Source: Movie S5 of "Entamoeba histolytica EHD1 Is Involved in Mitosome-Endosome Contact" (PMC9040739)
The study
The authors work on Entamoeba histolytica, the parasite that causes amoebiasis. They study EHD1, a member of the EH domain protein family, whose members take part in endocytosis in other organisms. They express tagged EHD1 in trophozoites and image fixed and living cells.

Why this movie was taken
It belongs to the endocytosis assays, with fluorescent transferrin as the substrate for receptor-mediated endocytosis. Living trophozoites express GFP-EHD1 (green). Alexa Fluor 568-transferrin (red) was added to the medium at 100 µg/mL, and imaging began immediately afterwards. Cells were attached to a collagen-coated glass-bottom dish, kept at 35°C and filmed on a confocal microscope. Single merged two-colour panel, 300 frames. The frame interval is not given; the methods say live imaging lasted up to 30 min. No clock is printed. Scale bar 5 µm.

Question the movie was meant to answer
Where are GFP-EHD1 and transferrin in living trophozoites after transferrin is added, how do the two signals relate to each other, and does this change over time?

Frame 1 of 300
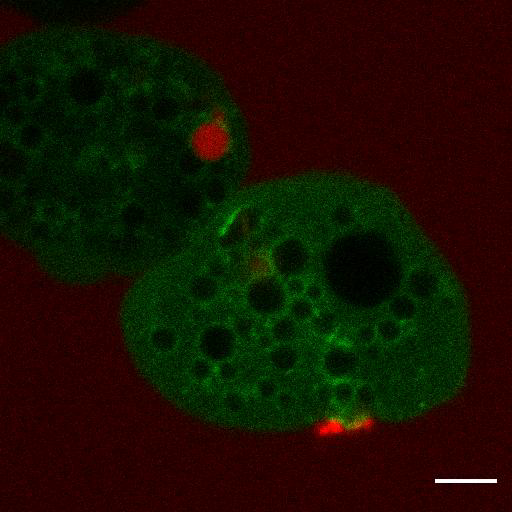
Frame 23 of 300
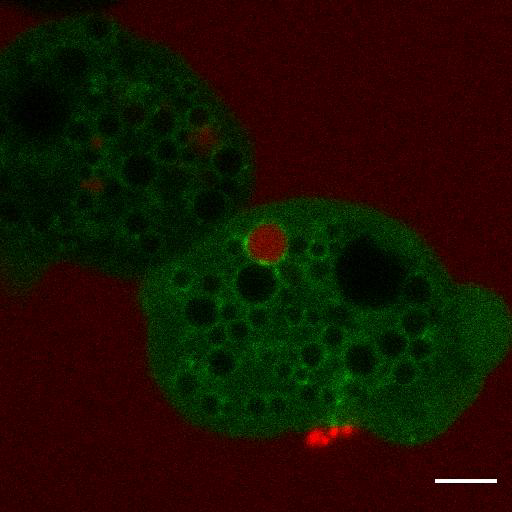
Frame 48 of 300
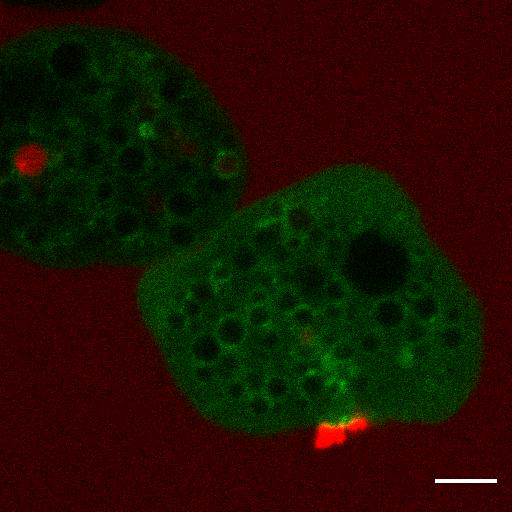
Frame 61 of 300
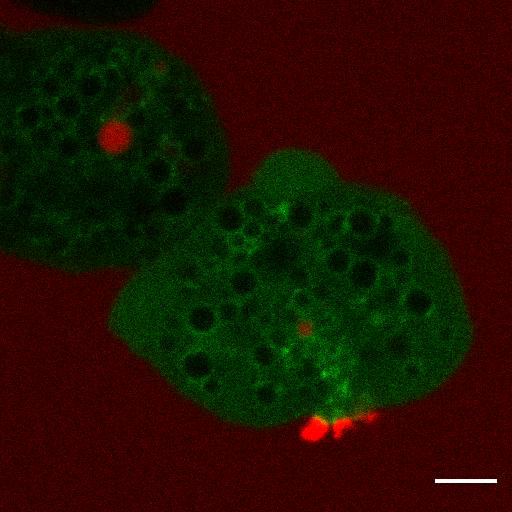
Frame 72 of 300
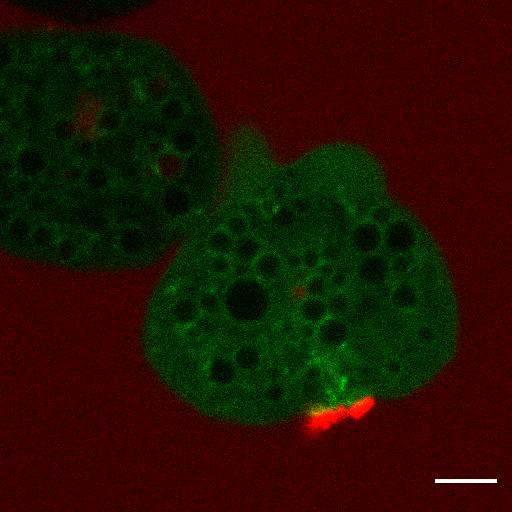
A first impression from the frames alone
Straight one-sided EHD1 strips recur on elongated vacuoles. Frames: a bright, nearly straight strip lies beside a compartment at frames 1-5, beside a collapsing vacuole at about 129-138, and beside an elongated vacuole at about 242-260. The later two lengthen as the vacuole elongates, and the last extends beyond the lumen at 243-246. Round vacuoles carry patches or rings instead. Known: EHD family ATPases can oligomerise on and tubulate membranes elsewhere. Inference: the strip may be a flat sheet or tubule bundle that removes membrane from a shrinking vacuole. One structure returning to the plane, or a rigid object inside the vacuole, would also make a straight edge.

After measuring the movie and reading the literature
Straight EHD1 strips on two misshapen vacuoles
In one living amoeba, a membrane-shaping protein gathered three times into a bright, nearly straight strip about 2 to 5 micrometres long; two of the three strips could be followed along one side of an elongated, irregular vacuole, and what the strip does there was not tested.

What cannot be tested comes first. One focal plane, no membrane dye and no mutant mean that membrane removal, and the choice between sheet, tubule and flattened cistern, remain open.

Trophozoites drink constantly and must retrieve swallowed membrane. EHD proteins, ATPases that assemble on membranes, help make and cut recycling tubules in animal cells. The first reader saw straight strips of GFP-EHD1 beside oddly shaped vacuoles and suggested membrane was being removed there.

The strips are real: three, in one cell, at frames 1-5, about 119-140 and 242-258. They reach 2.3-2.9 times cytosol and about 2-5 µm, with the width of an ordinary bright rim. Two of the three can be tied to an irregular vacuole. Of 402 round-vacuole samples, 3.7% have a sector above 2.2; of 24 elongated samples, four do, all from these two vacuoles. The other elongated vacuoles are smaller, so the comparison is imperfect, and across all vacuoles shape does not predict brightness.

The attached story fits one of two followed vacuoles. The second strip lengthens while its vacuole's section falls from 5.1 to 1.3 µm². The third shortens from 5.1 to 2.6 µm while the section grows from about 3 to 7 µm². A change in one plane need not be a change in volume. A shrinking vacuole is therefore not a general feature.

The paper explains polarised EHD1 as contact between two endosomes. In the third episode the far side stays near cytosol in all 17 measured frames, which argues against a contact. In episode 1, and at frames 125-128 and 137 of episode 2, something dark lies across the strip, and small vesicles are visible beside the second strip. Contact is thus weakened in one of three episodes only.

No flank strip was seen in the four other live movies. Movie S4 does show EHD1 tails on two endosomes and a straight thread near a ring. They resemble the extension at frames 243-246 and make tubulation plausible, not shown. Movie S2 has a one-sided arc on a round vacuole, so one-sidedness is not special to irregular vacuoles.

The paper, the nearest work I opened, reports tubulation of a trogosome in fixed cells. EHD1 on tubular recycling endosomes is known elsewhere, and shrinkage-linked tubules in macrophages. What is left as new is small: live straight strips on two irregular vacuoles of one cell expressing tagged EHD1. Fast volumetric imaging with a membrane dye, or electron microscopy of a strip, would settle its shape.

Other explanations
1. Endosome-endosome contact, the paper's account of polarised signal: about 20% as the full account. For: the paper describes it; frames 12-14 show such a bar; small vesicles adjoin the episode 2 strip at about 124-129, with dark far side at 125-128 and 137, and in episode 1. Against: no far-side lumen in 17 of 17 measured frames of episode 3. So it is argued against in only 1 of 3 episodes, and a flattened partner remains possible there.
2. Collapsed or flattened vacuole, two apposed coated rims: about 20%. For: peak excess over cytosol (1.4-1.9) is about three to four times the median rim's (0.5). Against: the main lumen stays open beside it and the width is that of one rim, but two apposed membranes would not be resolved.
3. Oblique cut of an ordinary coated sphere: under 5%. A sphere's section is circular; these lumens reach axis ratios of about 0.3-0.5.
4. Rigid object in the vacuole: about 5%. Only faint internal texture is seen (frames 112-116, 128); not tested further.
5. Overexpression as contributor: cannot be excluded. Tagged EHD1 induced for 24 h gives giant multivesicular bodies with thick EHD1 strips.
6. Scan or bleed-through artefact: very unlikely; the strips persist over many frames in changing orientations. Faint red along some strips may be bleed-through.

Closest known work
Nearest, opened: PMC9040739 (the source). Same: EHD1, same cells, trogosome tubulation in fixed cells, polarised signal at endosome contacts. Left as new: a live, nearly straight EHD1 strip on one side of an irregular, weakly loaded vacuole, 2 vacuoles in 1 cell.
PMC13282721 (opened, passages; EHD review): EHD1 localises to tubular recycling endosomes, prefers tubules to flat bilayers and drives fission. Differs: other organisms and in vitro; the preference counts against a flat sheet.
PMC9203271 (opened, passages): osmotic shrinkage of macropinosomes facilitates tubular extensions and recycling. Differs: no EHD protein in the passages read; macrophages.
PMC8325962 (abstract only): tubulating subdomains on macropinosomes, JIP4/Phafin2. Differs: protein and cell.
PMC9741607 (abstract only): EHD4 filaments that tubulate membranes. Differs: structural work.

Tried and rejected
A low-threshold census returned thousands of components and was discarded. A stricter one found parts of all three episodes among 22 tracks of three or more frames, most of them elsewhere, many near the aggregate; so it does not show that strips are rare or distinctive. 'Elongation predicts a bright flank' failed (rho 0.08). 'Wider than a rim, hence a bundle' failed. 'No second lumen across the strip' held in episode 3 only. Not run: threshold sensitivity, size-matched elongated controls, the detector on the other movies.

